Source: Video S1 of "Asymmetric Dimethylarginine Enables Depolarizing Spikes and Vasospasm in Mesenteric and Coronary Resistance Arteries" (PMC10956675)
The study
The authors isolate small mesenteric and intraseptal coronary arteries from male Wistar rats and mount them in a myograph. They test how asymmetric dimethylarginine (ADMA), a naturally occurring inhibitor of NO synthase, affects the membrane potential, calcium and contraction of the vascular smooth muscle, and the arteries' ability to relax.

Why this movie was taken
It belongs to separate experiments in which calcium inside smooth muscle cells was imaged in coronary arteries, to go alongside the electrical and tension recordings. It shows one coronary artery during exposure to ADMA (the concentration for this movie is not given in the text available; 300 µmol/L was the main dose in the study). Single greyscale panel; brightness reports intracellular calcium (the indicator is not named in the text available). Playback is real time, about 5.5 s in 167 frames, so roughly 0.03 s per frame. There is no printed clock or scale bar. The artery may itself move during recording.

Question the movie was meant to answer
How does the calcium signal in the artery wall behave over a few seconds in the presence of ADMA, where, and with what timing between cells?

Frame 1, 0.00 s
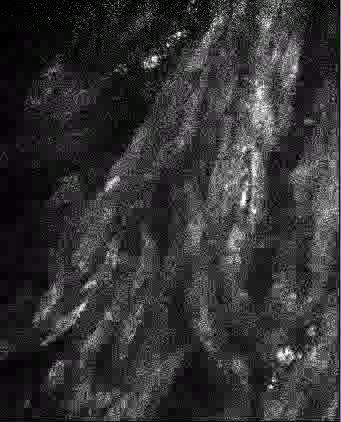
The wall of this small coronary artery is built largely of spindle-shaped smooth muscle cells packed side by side, and the elongated, roughly parallel bright strips are most likely these cells, singly or in small bundles. Their tone follows cytosolic calcium: calcium entering through voltage-gated channels, or released from the sarcoplasmic reticulum, activates calmodulin and myosin light-chain kinase, and the cell shortens. In arteries generally, gap junctions let voltage spread between neighbours, while endothelial NO restrains the muscle through cGMP, lowering calcium and favouring potassium channel opening. ADMA inhibits NO synthase, so it should weaken that brake. The movie asks what calcium then does: cells flashing together would suggest shared electrical excitation, whereas waves creeping along individual cells at different times would point to store release.

At this moment, already in ADMA, the calcium signal is uneven. Most strips are dim and grainy, a few cells in the central bundle are brighter, and small intense spots lie within or beside cells. A single frame cannot tell whether the wall is at its resting calcium or partway through a transient. The brighter cells could hold more calcium, but uneven dye loading, focal depth or compartmentalised dye would look the same, and the compact spots may be debris or damaged cells. Only change over time can separate these.

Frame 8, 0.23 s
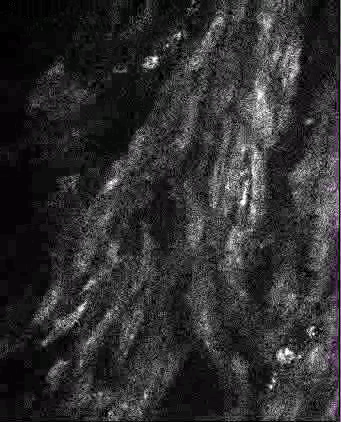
The muscle cells are already losing calcium signal together. Averaged over the strips, brightness falls by roughly 5% in this quarter second, and the fall appears in the upper bundle, the cells around the bright central streaks and the fanned-out cell ends alike. A shared fall within a few hundred milliseconds is what pumps and exchangers would produce as they clear a calcium transient, so the recording probably opened on the tail of one that peaked just before. Part of the first step is the compressed picture settling, because the empty surroundings also dim a little.

No front moves along any cell, which is not what asynchronous store-release waves would look like. The strips and compact spots keep their places, so no contraction or relaxation is visible; a mounted artery can change force without its cells visibly changing length.

The thin, intense streaks in the central bundle hold their place and most of their brightness. Calcium sparks usually fade within about a tenth of a second, so these are more likely trapped dye or a fixed structure.

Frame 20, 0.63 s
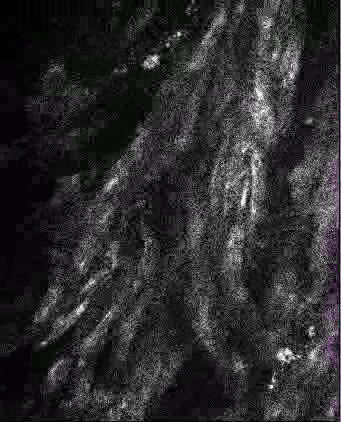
The muscle cells finish clearing the earlier calcium transient. The whole wall dims together by about another 6% and levels off near 0.6 s, in a decelerating fall with no cell lagging as a separate event. Calcium pumps in the sarcoplasmic reticulum and plasma membrane, with sodium-calcium exchange, normally produce such a decay, although slow release of calcium from the dye could stretch it.

The synchrony matters more than the size. If each cell were releasing calcium from its own store, neighbours would usually be at different stages; here they reach the floor together, so whatever raised their calcium probably reached them all at once. Because the rise itself was not recorded, its source stays open.

The cells and compact spots hold their positions, so no shortening or lengthening is visible. The narrow central streaks persist while their surroundings dim, which favours a standing difference in dye or calcium over individual sparks.

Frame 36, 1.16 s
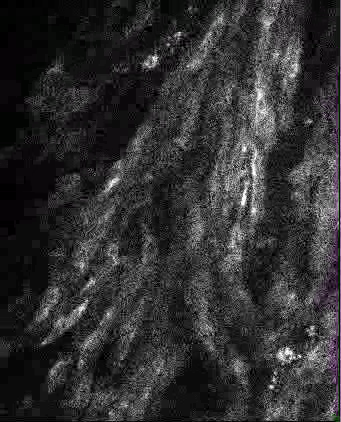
The muscle cells pass from rest into the start of a shared calcium rise. Their signal lies flat at its floor until about 1.0 s, then climbs slowly from about 1.06 s, and by 1.16 s it is about 9% above the floor. The climb is present in the upper bundle, the cells around the streaks and the fanned-out cells, so it is not one cell or one bundle starting alone. The brief flattening of texture near 0.8 s is a compression refresh and changes the cell average by only a couple of percent.

A slow foot common to all cells could be a gradual depolarisation, opening a few voltage-gated calcium channels and carrying the coupled muscle toward threshold. This is a guess, since voltage was not recorded here, and blending of neighbouring video frames could lengthen the foot. Store-release waves would instead start at separate sites and spread.

Cells and compact spots hold their positions, so no contraction is visible yet. The central streaks stay where they were.

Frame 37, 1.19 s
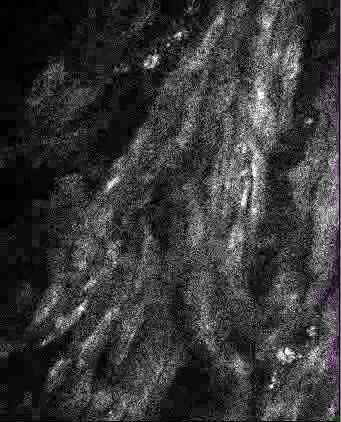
The muscle cells flash together. In this single 0.03 s step the signal over the strips jumps by a further 13%, to about 23% above the resting floor, in every bundle of the wall. The rise is strongest over the cells, smaller over the compact spots and slight in the empty corner, so calcium in the tissue has risen; light from neighbouring and out-of-focus cells probably lifts the gaps and the dim tissue outside the main bundle.

The half-rise falls within about 10 ms of 1.17 s across most of the wall. A store-release wave at tens of micrometres per second could not do that. The timing fits action potentials shared through gap junctions, opening voltage-gated calcium channels in all the cells almost at once. In small rat mesenteric arteries made excitable by drugs, such calcium spikes travel through smooth muscle gap junctions at about 2.6 mm/s (PMC6169741).

The fanned-out end of the bundle leads by about half a frame, roughly 15 ms, which could be real spread or the order in which the image was read out. No contraction is visible; shortening would normally lag.

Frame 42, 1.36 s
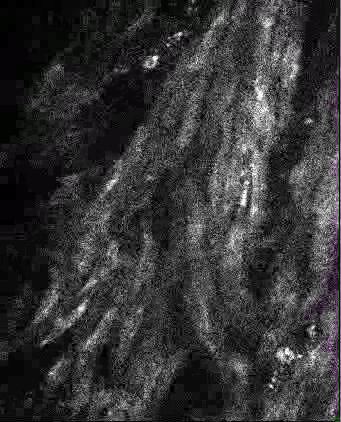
The muscle cells reach the top of the flash and begin to recover. Their shared calcium signal holds its peak at 1.19 to 1.23 s, then falls steadily, losing about a quarter of the rise by 1.36 s. Every bundle peaks and falls in step, so calcium entry has ended nearly together, as expected if brief action potentials closed in all the coupled cells, leaving pumps and exchangers to remove the ion.

The longer of the two central streaks looks thinner and broken, but its own signal has not fallen below its level before the flash. The cytoplasm around it has filled in, so the streak stands out less. It is therefore better read as a bright fixed structure seen against a changing calcium background.

Cell positions and lengths hold, and the compact spots do not shift relative to the cells, so no contraction is visible even though calcium has just peaked. The mounted artery may still be developing force without visible shortening.

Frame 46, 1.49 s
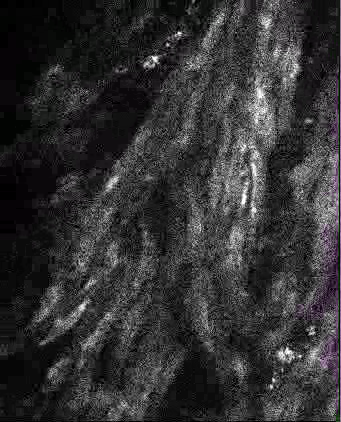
The muscle cells keep clearing calcium together. Over these 0.13 s the shared signal drops from about three quarters to little more than half of the flash amplitude, at the same pace in the upper bundle, the cells around the streaks and the fanned-out cells. No cell holds on to its calcium or starts a second rise, which argues against store release prolonging the flash in some cells and not in others.

The longer central streak looks more continuous again. Much of this is contrast: as the surrounding cytoplasm dims, the fixed bright structure stands out better. Its remaining changes of outline are within the grain and are not evidence of calcium refilling a compartment.

Cells and compact spots stay in place, so there is still no visible shortening some 0.3 s after the rise. A contraction too small to shift the cells, or force held at constant length, would not be seen.

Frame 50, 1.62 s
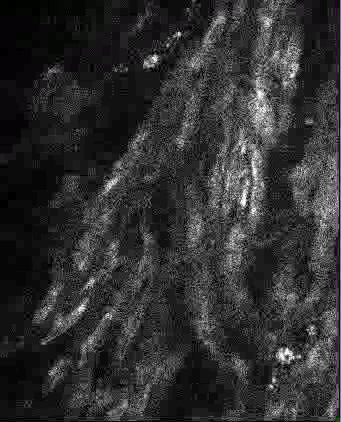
The muscle cells continue to recover from the flash. Their shared signal falls to about a third of its peak rise by 1.62 s, with half lost by about a third of a second after the peak. This speed fits calcium being pumped back into the sarcoplasmic reticulum and out of the cell, though the dye's own unbinding may set part of it.

The picture refresh at 1.59 s flattens the grain in cells and background alike, yet the decline resumes from the same level on the other side of it. If the earlier brightening had been produced by compression, a fresh picture should have wiped it out; its survival supports a real calcium change in the tissue.

The two central streaks stay fixed and bright. Cells and compact spots keep their positions, so no contraction is visible. Clearance this quick means calcium is raised for only part of a second per discharge.

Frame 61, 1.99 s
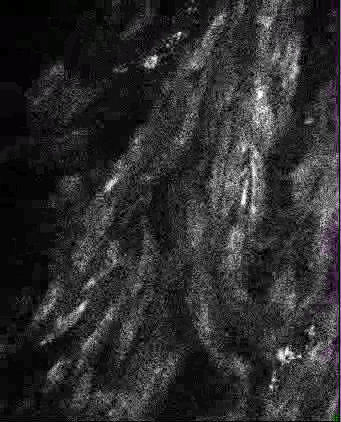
The muscle cells bring calcium almost back to rest. The shared signal falls to about a tenth of the flash amplitude by 1.99 s, along a smooth curve with a time constant near 0.5 s. Bundles that rose together also recover together, so the cells are ready for another discharge at about the same moment. The cell outlines and dark gaps become crisper partly because the cytoplasm and the light it spills into the gaps have dimmed.

No second event rides on the decay: no cell brightens on its own above the grain and no front advances. In other muscle preparations, depolarisation-driven calcium entry can also trigger store release; here such release is either absent, too small to see, or locked to the main flash.

Cells and compact spots hold their places, with no visible contraction. Both streaks persist, standing out more clearly again, as expected of a fixed structure in a dimming cell.

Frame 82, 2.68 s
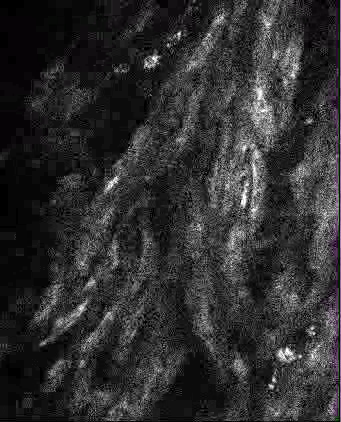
The muscle cells rest, then begin to rise together again. For about half a second their signal stays within a few percent of the same floor as before the first flash, and from about 2.65 s it starts upward; at 2.68 s it is about 6% above the floor in all parts of the wall. No cell flashes alone during the pause and no wave crosses one.

A return to the same floor means calcium is not accumulating visibly from one discharge to the next. Steady calcium entry may still hold tone between flashes, but an uncalibrated signal cannot show how high this resting level is. The quiet interval followed by a common upturn suggests a rhythmic depolarisation of coupled cells, with voltage-gated channels opening as threshold is approached; this remains inferred.

The coarser texture near 2.4 s is a picture refresh and does not alter the trend. Cells, streaks and compact spots stay in place, so there is no visible contraction.

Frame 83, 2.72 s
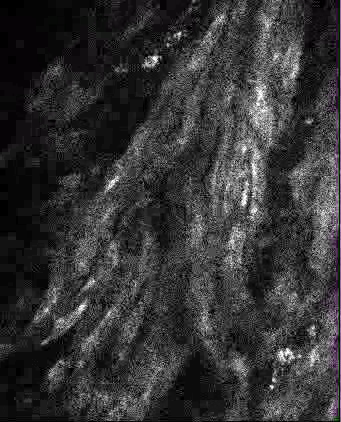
The muscle cells discharge a second time. Within this one 0.03 s step the signal over the strips climbs from about 6% to 18% above the floor, in the upper bundle, around the central streaks and in the fanned-out cells together. As in the first flash, the half-rise, at 2.70 s, is shared across most of the wall to within about 10 ms, with the fanned-out end ahead by less than half a frame.

The interval since the first flash is 1.53 s. A repeated rise in so many cells at almost the same instant fits coupled electrical firing and not chance overlap of separate store-release waves. In intraseptal coronary arteries of rats, blocking NO synthase with L-NAME depolarises the muscle and brings out brief depolarising spikes that a T-type calcium channel blocker stops (PMC7418934). ADMA could act the same way here, though voltage and channels were not tested in this movie.

The cells, streaks and compact spots keep their places; any shortening would lag.

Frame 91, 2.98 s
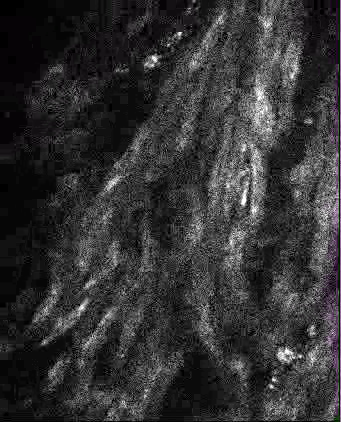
The muscle cells complete the second flash and begin to recover. The shared signal peaks at 2.75 s, about 23% above the floor and almost the same height as the first, then falls to about 60% of that rise by 2.98 s. Near-equal heights suggest that each discharge admits a similar amount of calcium and that the cells had recovered fully in between.

The thinner strips and darker gaps by 2.98 s are the wall dimming as calcium is cleared. The decay has no visible leader and no front, so removal proceeds in all the cells at once.

In the central bundle the dark line between the streaks becomes easier to see as the cytoplasm dims, and a faint curved extension lies above the short streak without spreading. Cells and compact spots keep their places a quarter of a second after the peak, so contraction, if present, is too small to move them or is held at constant length.

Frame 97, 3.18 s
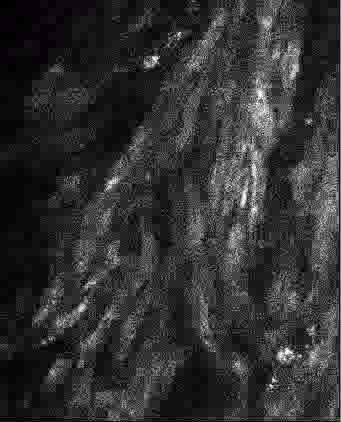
The muscle cells go on clearing calcium after the second flash. Their shared signal falls from about 60% to 40% of the flash amplitude by 3.18 s, following nearly the same time course as the first recovery, and no cell breaks away from it. Repetition of the same decay implies that the pumps and exchangers, or the dye that reports them, behave alike from one discharge to the next.

At 3.18 s the strips look patchy and the background blocky because the picture is refreshed in that frame. The refresh alters texture but interrupts the decline for only a single frame, so the fall in calcium signal and the change in grain should be kept apart.

The central streaks and the faint curved extension above the short one stay where they are and recruit nothing around them. Cells and compact spots keep their positions, so no contraction is visible.

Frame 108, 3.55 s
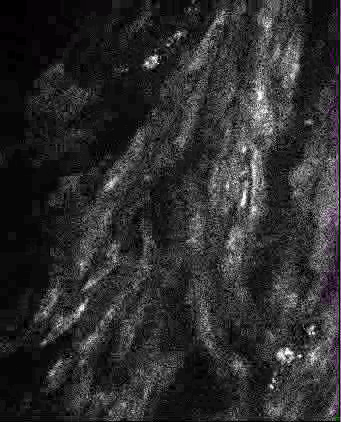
The muscle cells return almost to rest after the second flash. By 3.55 s the shared signal is within about a tenth of the flash amplitude from its floor, and the strips have dimmed in step. Full recovery within about 0.8 s of the peak leaves a quiet period before any further discharge, when each cell's calcium can fall and its channels recover from inactivation.

The sharper outlines early in this interval are the picture recovering from its refresh, while the continuing loss of brightness is the calcium decay. No cell brightens on its own and no front travels along one, so the falling phase carries no visible store-release wave.

In the central bundle the curved extension above the short streak varies in clarity but does not travel or grow. The dark line between the streaks persists and is probably anatomical, perhaps a cleft between cells or a dye-poor compartment. Cell ends and compact spots hold their places, with no visible contraction.

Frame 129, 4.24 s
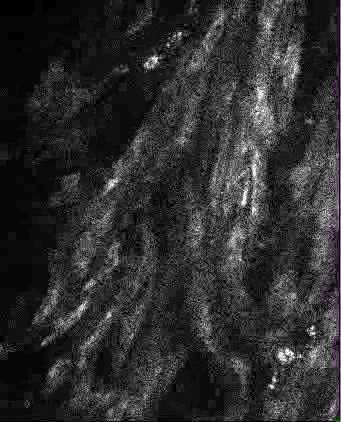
The muscle cells rest between discharges and then start upward once more. From 3.55 s the signal settles to its floor and stays within a few percent of it until about 4.2 s; at 4.24 s it is about 3% above, a small rise seen in all parts of the wall but close to the grain. No cell flashes alone in this gap and no wave crosses one.

The floor is the same as before the first two flashes, so the repeated calcium entry is being fully removed and does not add up visibly. A silent pause about as long as the last suggests a pacemaking process shared by the coupled cells, such as slow depolarisation after recovery of calcium and potassium channels, though only a voltage recording could identify it.

A picture refresh near 4.0 s changes texture briefly without a lasting shift in level. The streaks, tapered cell ends and compact spots keep their places, so no contraction is visible.

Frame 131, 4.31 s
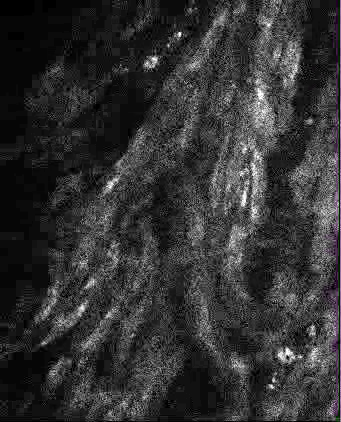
The muscle cells enter a third shared discharge. Over these 0.07 s their signal climbs by about a tenth, and by 4.31 s it is over half way to the height of the earlier flashes, in the upper bundle, the cell above the central streaks and the fanned-out cells alike. The half-rise, at 4.29 s, comes 1.60 s after the second, close to the previous interval of 1.53 s.

This regularity, with near-simultaneous rise in all the cells, supports rhythmic electrical firing of the coupled muscle at about 0.6 to 0.7 per second. It does not follow the picture refreshes, which recur every 0.8 s and fall at other moments. Again the fanned-out end is furthest along, by about half a frame; spread along the wall and image readout both remain possible explanations.

The small hook between the central streaks varies in outline but recruits nothing around it. Cells and compact spots hold their places, with no visible contraction.

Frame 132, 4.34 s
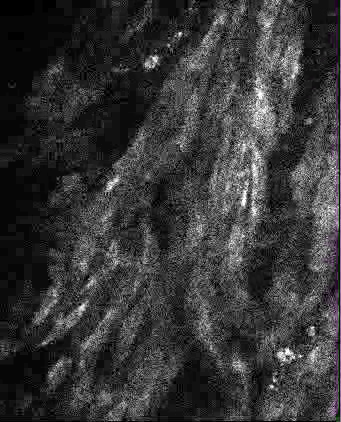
The muscle cells reach the top of the third flash. In this 0.03 s step the signal over the strips rises again, to about 23% above the floor, so this is a continuing calcium entry and not a one-frame change of texture. All parts of the wall arrive at the peak in the same frame, including those that were slightly behind at 4.31 s.

Most of the rise has taken less than a tenth of a second, which suits voltage-gated calcium entry during an action potential. A store-release wave could rise as fast at one spot but could not reach every cell this close together.

The peak matches the first two in height, so the discharges are uniform, with no visible growth or fading. The central streaks brighten proportionally less than the cytoplasm around them, as expected if much of their signal is fixed dye. Cells and compact spots keep their places; shortening would lag calcium by longer than this step.

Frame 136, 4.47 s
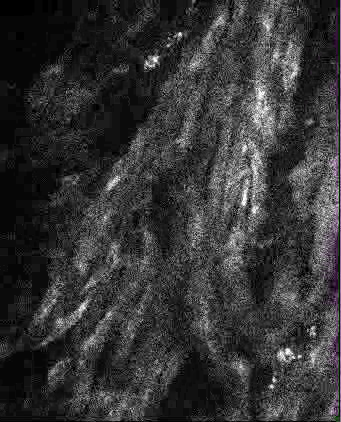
The muscle cells begin to clear calcium from the third flash. The shared signal holds its peak until 4.37 s, then drops to about three quarters of the flash amplitude by 4.47 s. The strips look slightly thinner and the gaps darker because the cytoplasm is dimming everywhere in step, with no cell leading.

The brief plateau followed by an immediate fall suggests that calcium entry is short and ends together in the coupled cells. Under ADMA, therefore, the wall is neither silent nor held at a steady high calcium: it receives brief, shared pulses separated by recovery.

In the central bundle the hook between the streaks and the broken look of the longer streak come with the high surrounding signal, which lowers their contrast, and nothing spreads from them into the cell. Cells and compact spots keep their places, so no shortening is visible after this flash either; force developed at constant length would not show.

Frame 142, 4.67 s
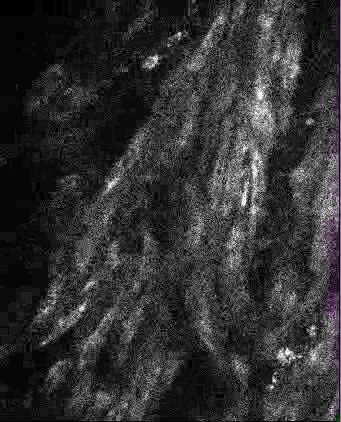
The muscle cells continue their shared recovery. By 4.67 s the calcium signal has fallen to a little under half of the flash amplitude, about a third of a second after the peak, matching the two earlier flashes. The thinner look of many strips is this loss of calcium signal, seen across the whole wall.

A decay that repeats so closely argues that removal of calcium is not yet being overloaded by repeated firing. The balance of sarcoplasmic reticulum pumping, extrusion and dye kinetics behind it cannot be separated here.

In the central bundle the longer streak looks more continuous as its surroundings dim. This is a change in contrast and not local release: its own brightness is not rising while the cell around it falls. No front moves from one cell to the next, and tapered ends and compact spots hold their places, so no contraction is visible.

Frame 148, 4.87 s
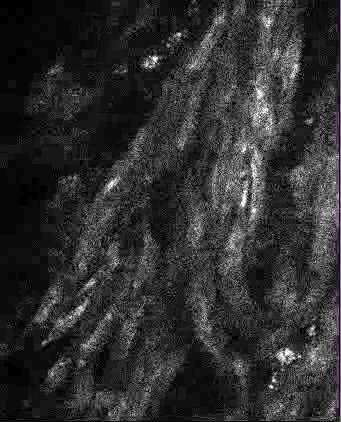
The muscle cells have cleared about three quarters of the third flash's calcium signal by 4.87 s. The decline runs through all the bundles together, and the darker gaps and sharper outlines come mainly from this dimming, with some help from the picture refresh at 4.77 s. The refresh interrupts the curve for only one frame.

No cell starts a separate event during the decay. In contrast to the asynchronous calcium waves seen in other arteries, where each cell keeps its own time, these cells share both the start and the end of each rise. That is the behaviour expected of a tissue joined electrically by gap junctions, although the junctions were not tested here.

The longer streak ends in a small bright bead beside the steady short streak and the dark line between them; none of these spreads into the cell. Cell ends and compact spots stay in place, so the wall is not visibly contracting.

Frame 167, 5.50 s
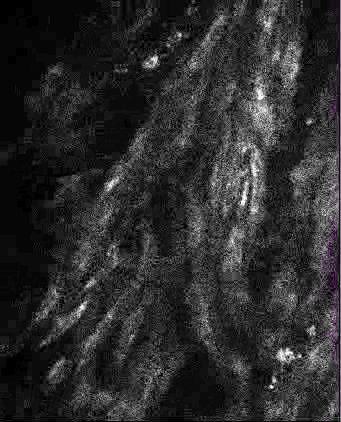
The muscle cells end the recording at rest, having cleared the third flash. In this last 0.63 s the shared signal falls the remaining quarter of the flash amplitude to the same floor reached before each discharge, and no new rise begins. At the observed spacing of about 1.5 to 1.6 s, the next would fall just after the end.

Across 5.5 s in ADMA the wall has fired three times, at about 1.17, 2.70 and 4.29 s, after opening on what was probably the tail of an earlier transient. Each flash raised the signal by about 23% almost simultaneously in all the cells. Rhythmic, coupled electrical discharge is the simplest explanation. Without a period before ADMA, the movie alone cannot show that ADMA started it.

The short streak and the curved upper end of the long one flank a dark line and may be two sides of one elongated structure, perhaps cytoplasm around a dye-poor core or a cleft between cells. Cell ends and compact spots have kept their places, so no contraction was visible.

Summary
Smooth muscle cells in the coronary artery wall set its tone through cytosolic calcium. Calcium enters through voltage-gated channels or leaves the sarcoplasmic reticulum, then activates myosin light-chain kinase. In arteries generally, gap junctions share voltage between cells, and endothelial NO, acting through cGMP, restrains excitability. ADMA inhibits NO synthase and so should weaken that restraint.

In 5.5 s in ADMA the cells, seen as roughly parallel strips, flashed together three times. The recording opened with calcium signal falling across the wall to a floor by about 0.6 s, probably the tail of an earlier transient. Shared rises followed, with half-rise at 1.17, 2.70 and 4.29 s. Each had a small foot, took about a tenth of a second, lifted the signal over the cells by about 23%, and decayed with a time constant near 0.5 to 0.6 s to the same floor. No wave crept along a cell and no separate cell event stood out from the grain. No shortening was visible, although a mounted artery can develop force at constant length.

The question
Calcium in the wall behaves as rhythmic, whole-field flashes about 1.5 to 1.6 s apart (0.6 to 0.7 per second). They involve every bundle, with half-rise shared by most of the wall to within about 10 ms, far too close for store-release waves of tens of micrometres per second. Electrical discharge spreading through gap junctions and opening voltage-gated calcium channels is the best explanation. The flashes are not the picture refreshes: those come every 0.8 s at other moments, and the raised signal persists through them. With no pre-ADMA period or control artery, the movie cannot show that ADMA caused the flashes. Other work makes it plausible: in rat intraseptal coronary arteries, L-NAME causes depolarisation and spikes that T-type calcium channel block stops (PMC7418934), and whole-field flashes at about 1 per second occur in coronary arteries treated with L-NAME (PMC10953346).

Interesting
First, the fanned-out end of the bundle led each flash by about a third to two thirds of a frame, 10 to 20 ms. This could be conduction, as calcium spikes travel at about 2.6 mm/s in drug-excited mesenteric arteries (PMC6169741), or the order of image readout. My confidence in real spread is low. Faster imaging with the artery turned through 180 degrees would decide, and a gap junction blocker would test coupling.

Second, each flash began with a slow common foot, lasting about a tenth of a second in the first. It may be a pacemaker depolarisation, perhaps through T-type channels, that brings L-type channels to threshold. Blended video frames could lengthen it. Simultaneous voltage recording, with T-type and L-type blockers added separately, would test this.

Third, the brightest cell rose only about 15% and the central streaks about 8 to 14%, against 20 to 30% in most cells. Fixed or compartmentalised dye probably adds to their resting brightness, but higher resting calcium or display limits could also shrink the change. I am fairly confident that the streaks are fixed structures: they look fainter during flashes because the cytoplasm around them brightens. Ratiometric imaging before and after ADMA, with nuclear and membrane stains, would separate these.

